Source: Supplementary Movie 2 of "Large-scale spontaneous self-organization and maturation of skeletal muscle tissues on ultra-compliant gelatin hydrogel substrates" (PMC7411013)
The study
The authors grow C2C12 mouse myoblasts on gelatin hydrogels cross-linked with the enzyme transglutaminase (TG), varying gelatin and TG content to change stiffness. They compare how the cells arrange, fuse into myotubes and mature on these gels and on ordinary tissue culture polystyrene. The gel surfaces are isotropic, with no moulded or printed pattern.

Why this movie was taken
It is one of a set of live recordings used to look at the function of myotubes on different gels. This one is the 'medium' gel, 5% w/v gelatin with 0.6 U/ml TG (Young's modulus about 6 kPa), at day 12 of differentiation. Single-panel bright field view, greyscale, with no fluorescent marker; the paper describes no electrical or drug stimulation. Scale bar 1000 µm. The movie has 79 frames; the frame interval is not stated and no clock is printed.

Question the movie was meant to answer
What, if anything, do the myotubes on this gel do during the recording, and is it the same across the field?

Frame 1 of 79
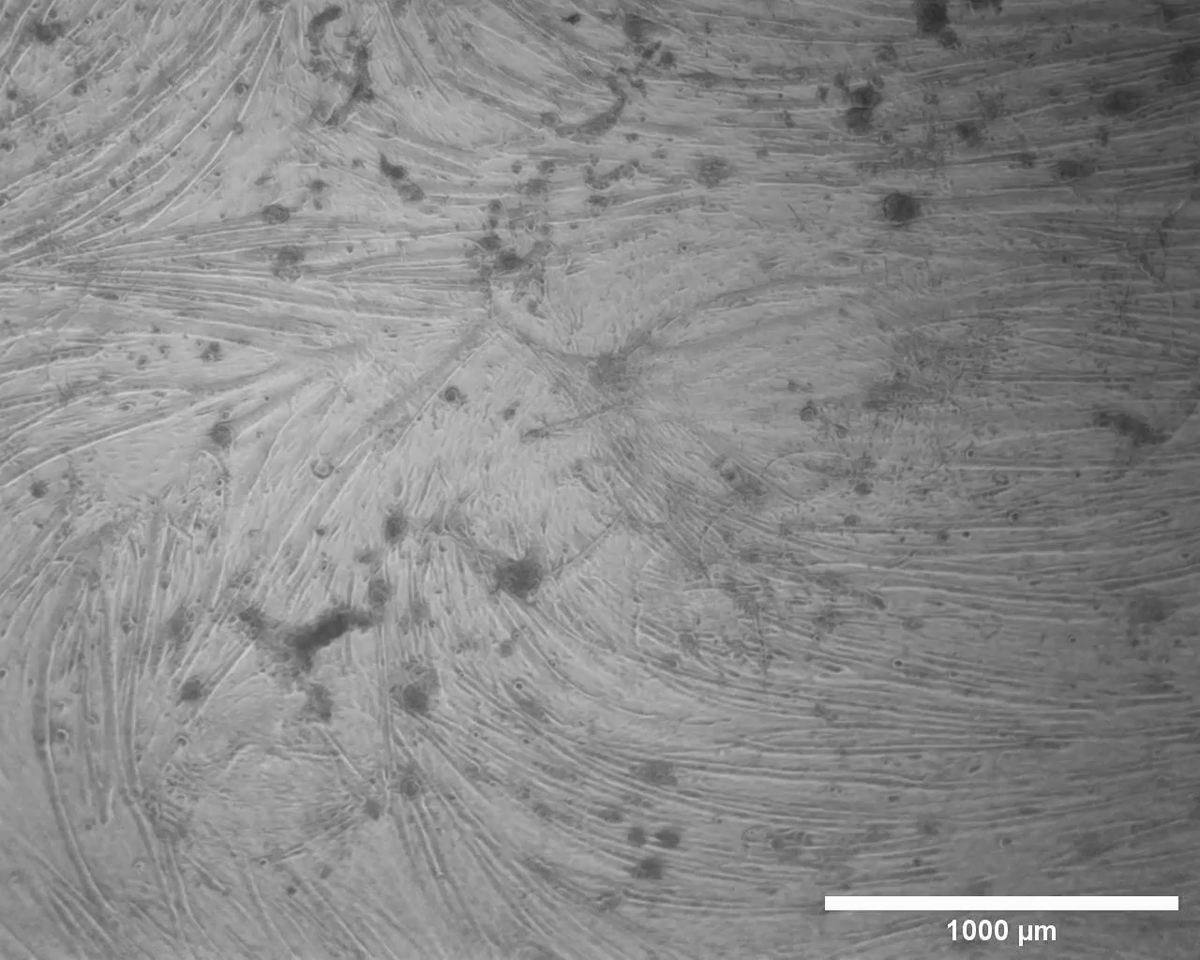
These C2C12 myoblasts have withdrawn from the cell cycle and fused into multinucleate myotubes, seen in bright field as long, near-parallel ridges, many running for hundreds of micrometres. Neighbouring myotubes share a direction over millimetre-sized domains: they run nearly straight through one side of the culture, and elsewhere they fan and curve around one another. As the gel is unpatterned, this order probably arises from elongated cells crowding and aligning before fusion. Where domains with different directions meet, near the middle, bundles converge on a dense knot with radiating strands, perhaps a site of concentrated tension. Between the bundles lie flatter areas with short, less ordered texture, probably unfused cells, while the dark clumps are likely rounded or dead cells and debris.

In mature muscle cells, membrane depolarisation releases calcium from the sarcoplasmic reticulum, and calcium lets myosin pull on actin in the sarcomeres. Cultured myotubes can do this spontaneously, and a gel of about 6 kPa, somewhat softer than the 10–50 kPa reported for native skeletal muscle (PMC4924097), should yield as they shorten. With no stimulus described, the recording tests whether these cells twitch by themselves, and whether they do so together or in separate patches. One frame shows a dense, locally aligned culture, but cannot show sarcomeres or whether any myotube is contracting.

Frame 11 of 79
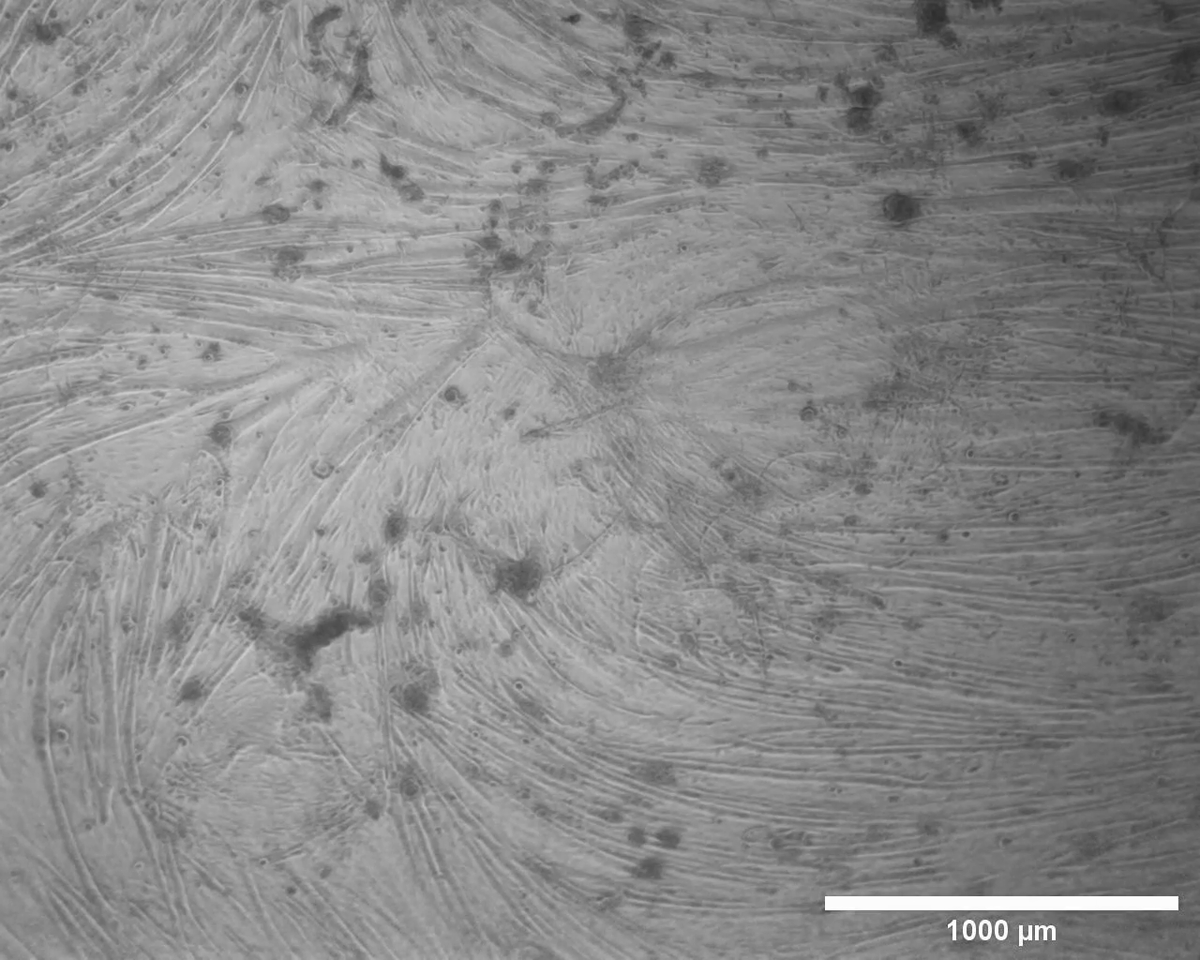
Myotubes at the far lower side of the straight domain give a small, brief pull at the start of this interval, and the culture then rests. By frame 3 a cell clump there has been drawn about 18 µm along the bundles toward the edge of the view. Clumps on the lower curved bundles follow by about 10 µm and the large clump below the knot by about 8 µm, and by frame 5 all are back to within about 1 µm. The displacement fades with distance, and the fan, the knot and the upper bundles move only 0–4 µm, which argues against drift of the dish.

A pull that appears and reverses within three or four frames is what a spontaneous twitch would do: calcium is released, myosin shortens the cells, and reuptake lets the gel draw them back. Nothing approaches from the opposite side, so the shortening cells probably lie at or beyond the edge of the view, and most of the tissue seen moving is probably dragged along. The central myotubes stay quiet throughout, so they are resting between firings or have yet to show that they can contract. Their steady shape is also compatible with constant tension in the knot. With the frame interval unknown, the rest cannot be given in seconds.

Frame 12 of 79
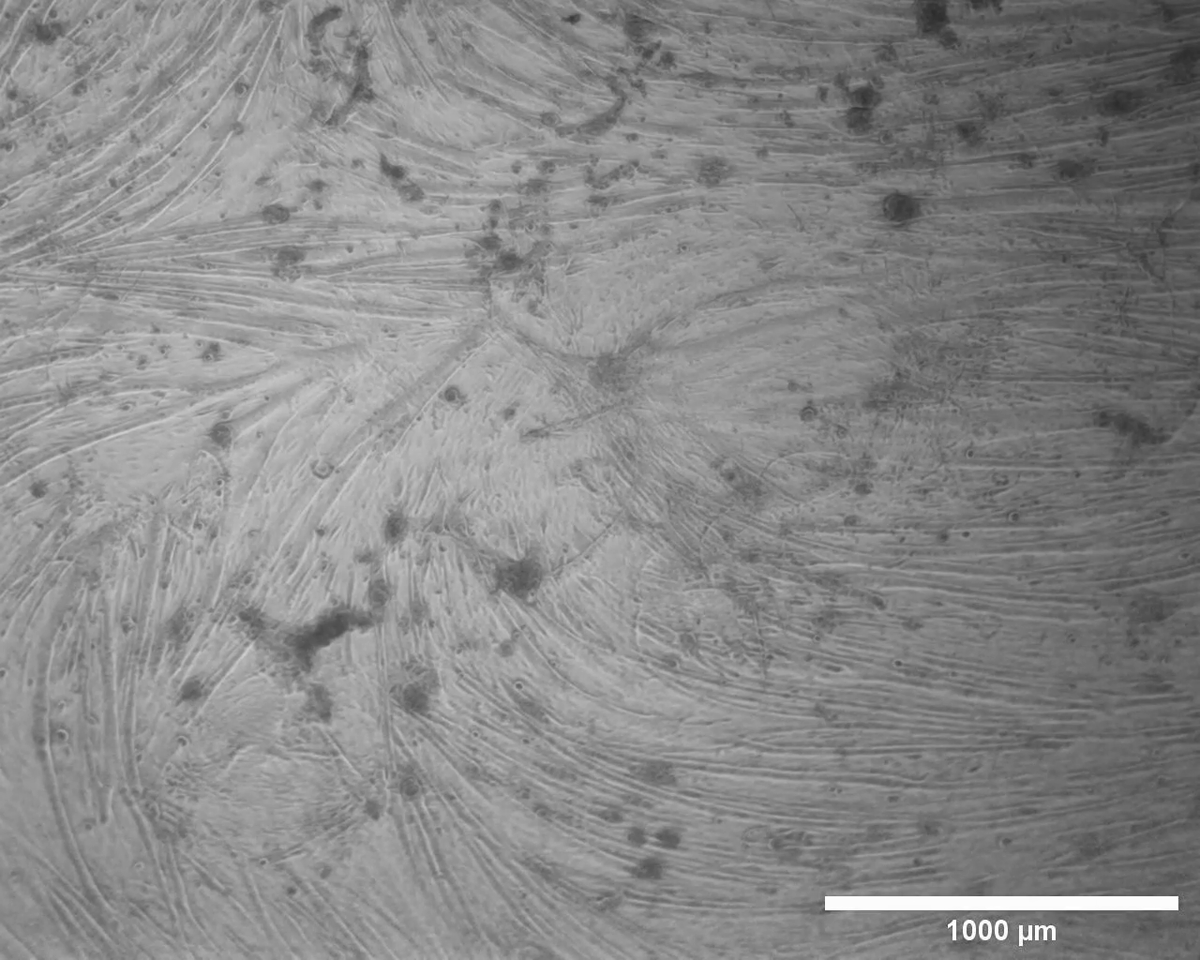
The myotubes stay at their resting length over this single-frame step, with no twitch that can be separated from frame-to-frame flicker. The fan of myotubes converging at the edge of the view is a useful place to check: a contraction there should pull the bundle along its axis and carry the attached clumps with it. Both the clumps on the bundle and those between its branches keep their spacing to within about 1 µm, and the strands running toward the central knot neither straighten nor buckle.

A coordinated contraction strong enough to deform the gel is therefore unlikely at this moment, in this fan or across the rest of the culture. The far lower myotubes that pulled around frame 3 have now been quiet for several frames, so whatever drove that pull is not sustained. For the central myotubes the step adds little: they may be between spontaneous calcium releases or may not be firing at all, and one unchanged step cannot separate the two.

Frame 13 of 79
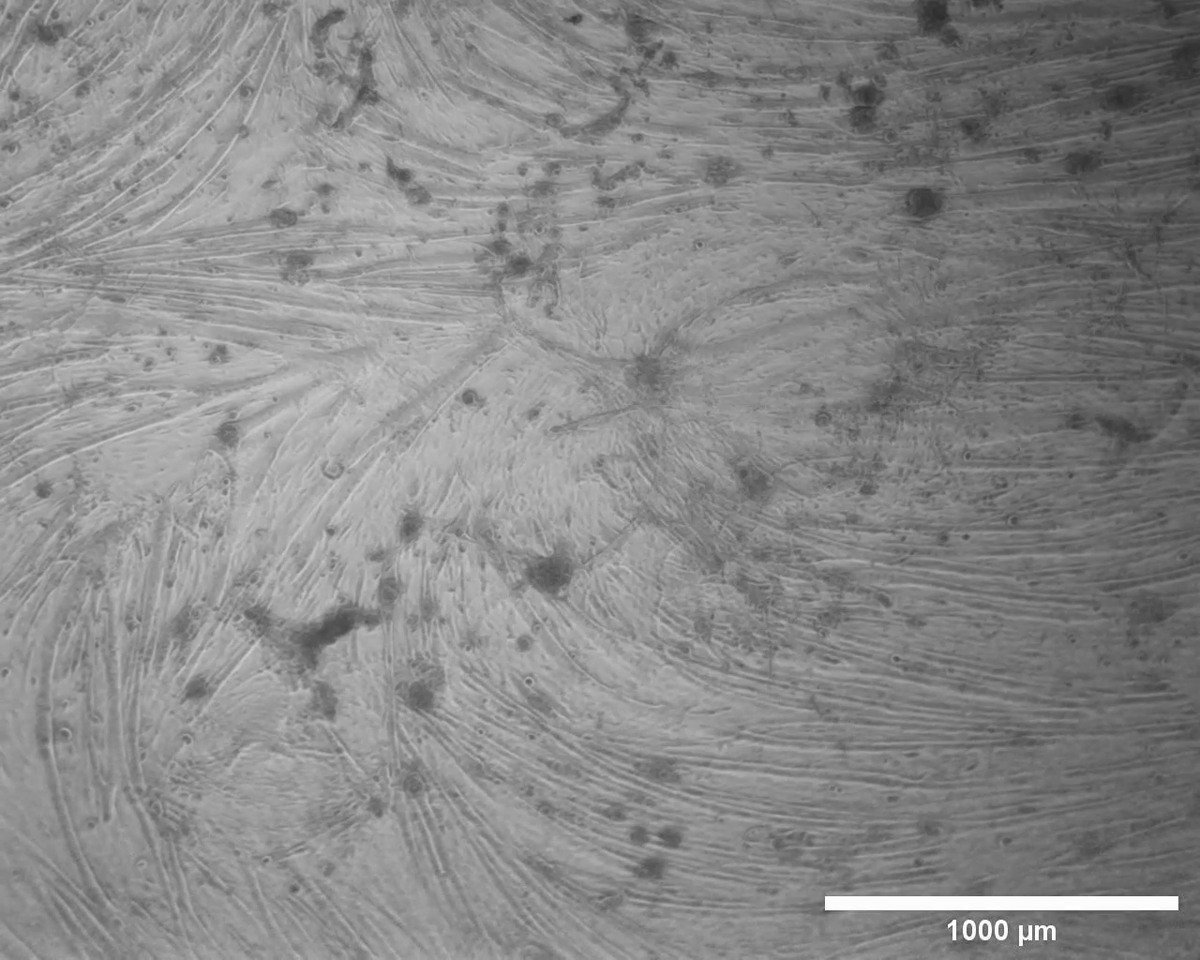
The central myotubes now contract, together with the straight bundles beside them. In one frame step the central knot jumps about 100 µm toward the straight-bundle side, and the large clump below it follows by roughly 85 µm. Cell clumps further into the straight domain move progressively less, and those at its far end, level with the knot, move about 40 µm the opposite way. The stretch of roughly 1.5 mm between knot and far end therefore shortens from both ends, by about a tenth, while the tissue behind the knot is drawn out, probably passively.

The response is uneven. The fan follows by about 20–30 µm and the lower bundles by about 10–20 µm, probably dragged along, and the opposed movement of the two ends rules out a shift of the whole dish. The probable cause is spontaneous depolarisation releasing calcium in many myotubes nearly together, their pull spreading through the knot, its strands and the soft gel. Recoil after a strand tore would not readily pull both ends inward, and no tear is visible, but a return to the resting position is needed to establish a twitch. The central cells' earlier stillness now looks like rest rather than inability to contract.

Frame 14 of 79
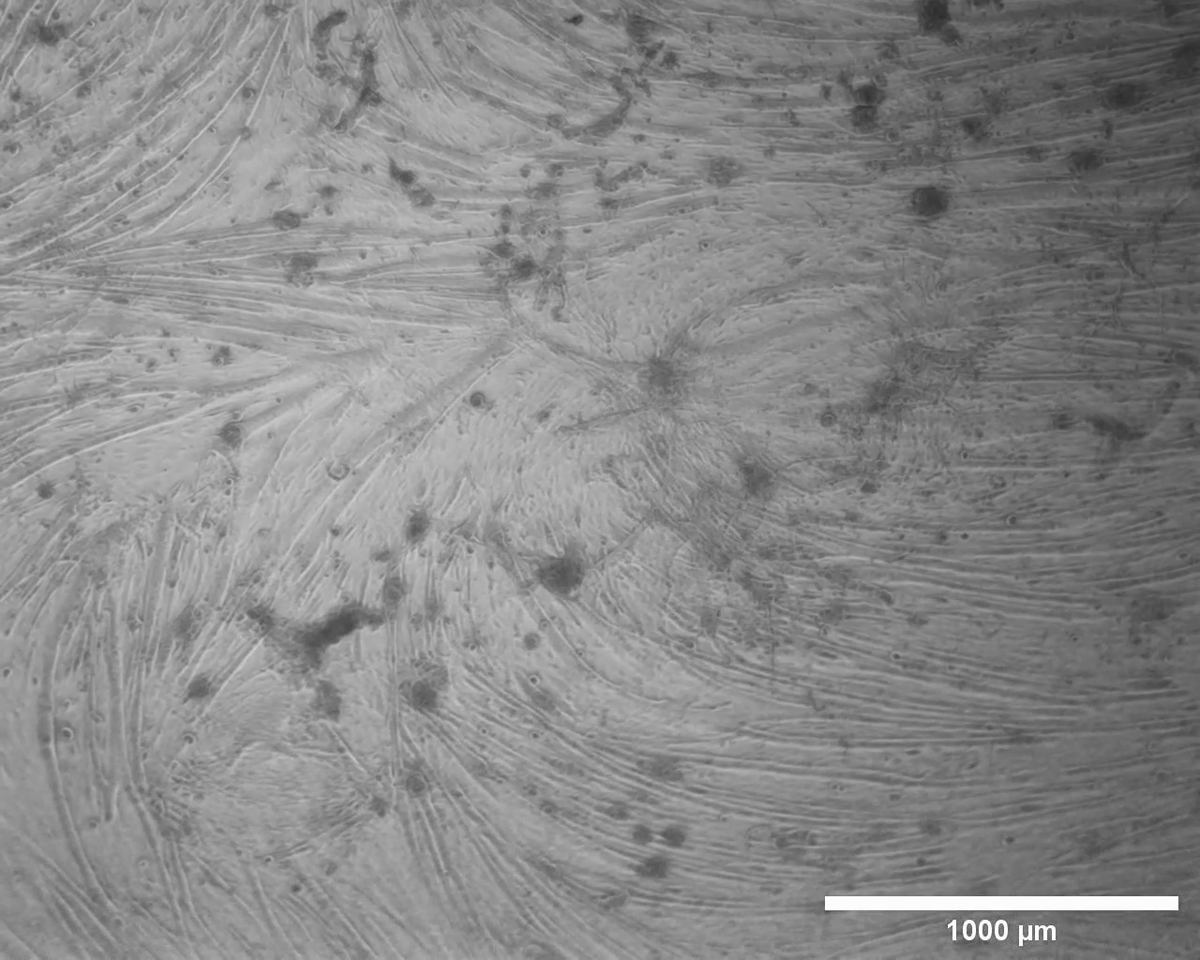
The myotubes are still shortening, but less per frame: the central knot moves about 40 µm further toward the straight-bundle side, against roughly 100 µm in the previous step, and the large clump below it about 30 µm. On the far side of the straight domain, cell clumps level with the knot move a further 20 µm or so the opposite way, half their previous step, while those between hardly move. The active myotubes keep pulling inward from both ends, and the stretch between is now about 14% shorter than at rest, which further weakens recoil from a torn strand.

Calcium is probably still raised and cross-bridges still cycling, with the slowing perhaps marking the approach to peak, as the stretched gel and passive tissue behind the knot resist harder. Shortening remains patchy: the fan and lower bundles shift by only about 10 µm. On the lower bundles this shift is toward the far lower edge of the view, as at frame 3, so a second weak pull from there may be hidden under the central one. No relaxation is visible yet, so a twitch and a longer contraction both remain possible.

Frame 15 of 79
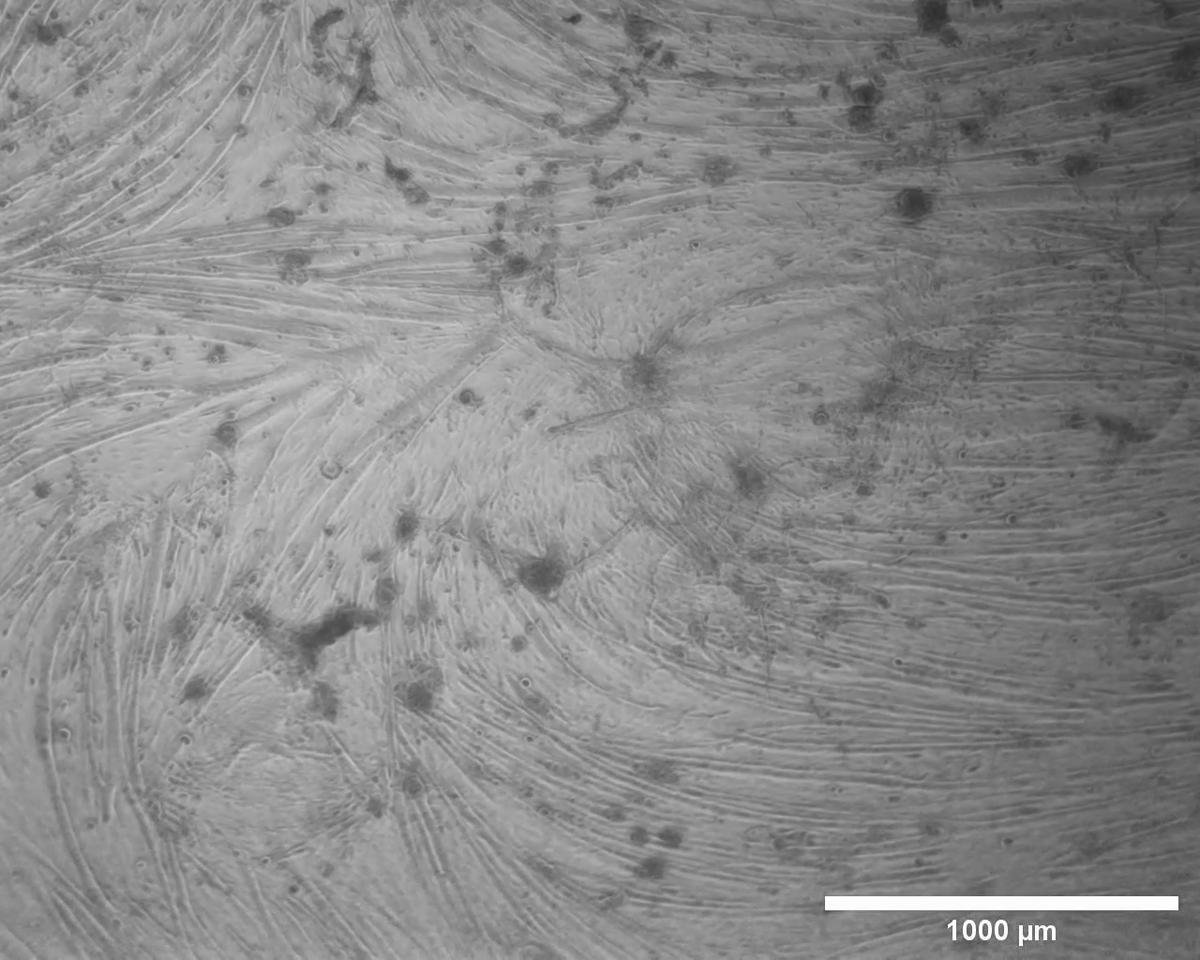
The myotubes have begun to relax: the stretch that shortened over the last two steps is lengthening again from both ends. The central knot moves back about 45 µm and the large clump below it about 55 µm, roughly a third and a half of the distances they were pulled. Clumps deeper in the straight domain move back only 10–20 µm, while those at its far end shift about 20 µm outward, the opposite way.

This reversal favours a spontaneous twitch over recoil from a torn strand. Calcium is probably being pumped back into the sarcoplasmic reticulum, so cross-bridges detach and the stretched gel and passive tissue behind the knot pull the cells back elastically. The return is slower per frame than the first pull, perhaps because some tension remains or relaxation began partway through the interval. The fan and lower bundles move back about 10–20 µm, consistent with being dragged along. Recovery is still incomplete.

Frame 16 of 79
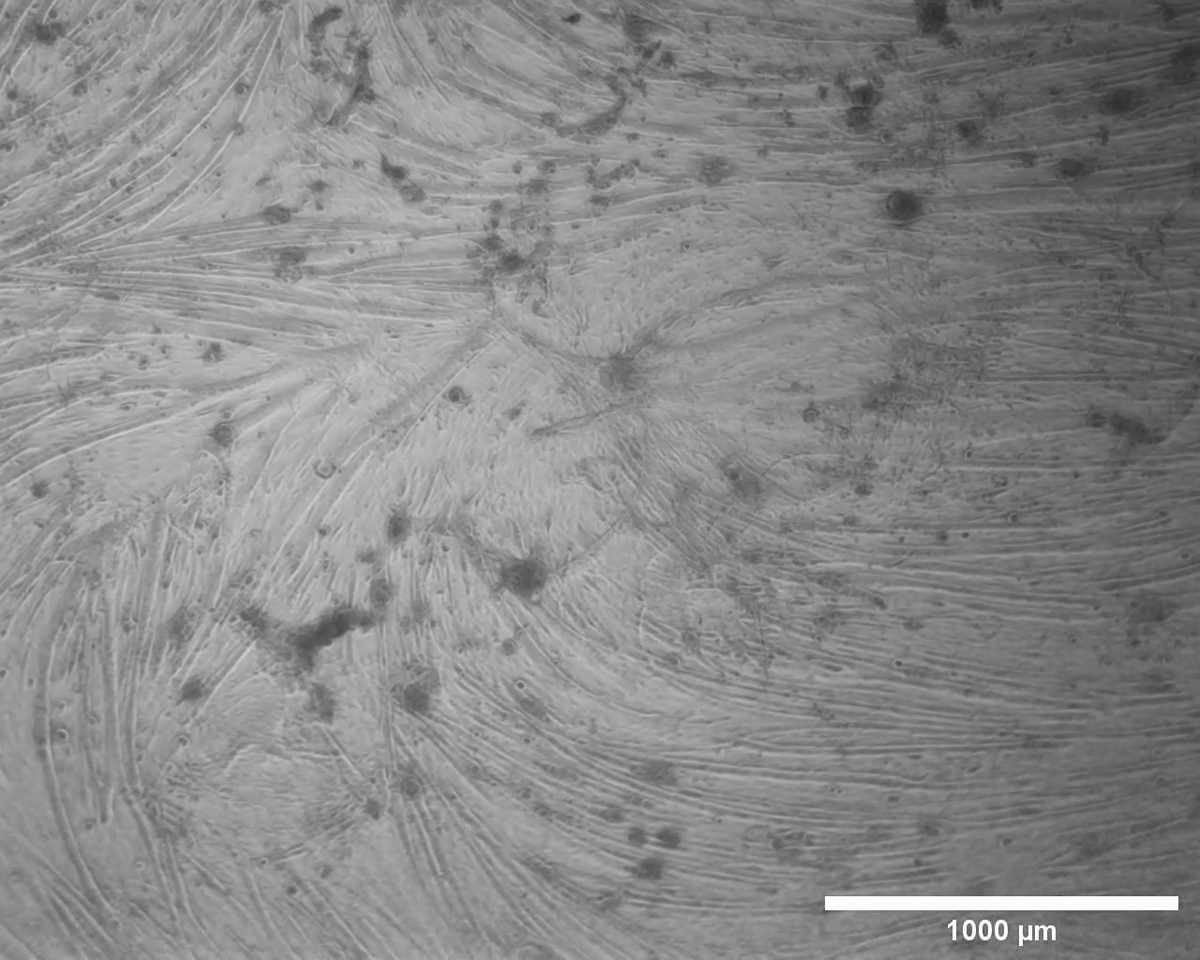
The myotubes are still relaxing, and most of the shortening has now been undone. The central knot moves back about another 70 µm and the large clump below it about 50 µm, so of the roughly 140 and 115 µm they were pulled, very roughly 25 and 10 µm remain. At the far end of the straight domain, clumps level with the knot move outward again, by about 20–40 µm, so the contracted stretch is lengthening from both ends.

The knot returns faster than in the previous interval (about 45 µm), which suggests relaxation began partway through that one, rather than being held back by slow elastic recoil. Probably calcium reuptake has let most cross-bridges detach, leaving the gel and the stretched cells behind the knot to pull the tissue back. The fan and lower bundles shift only about 5–15 µm, still consistent with passive dragging. This near-complete, non-tearing recovery strengthens the case for a spontaneous twitch, though full rest is not yet reached.

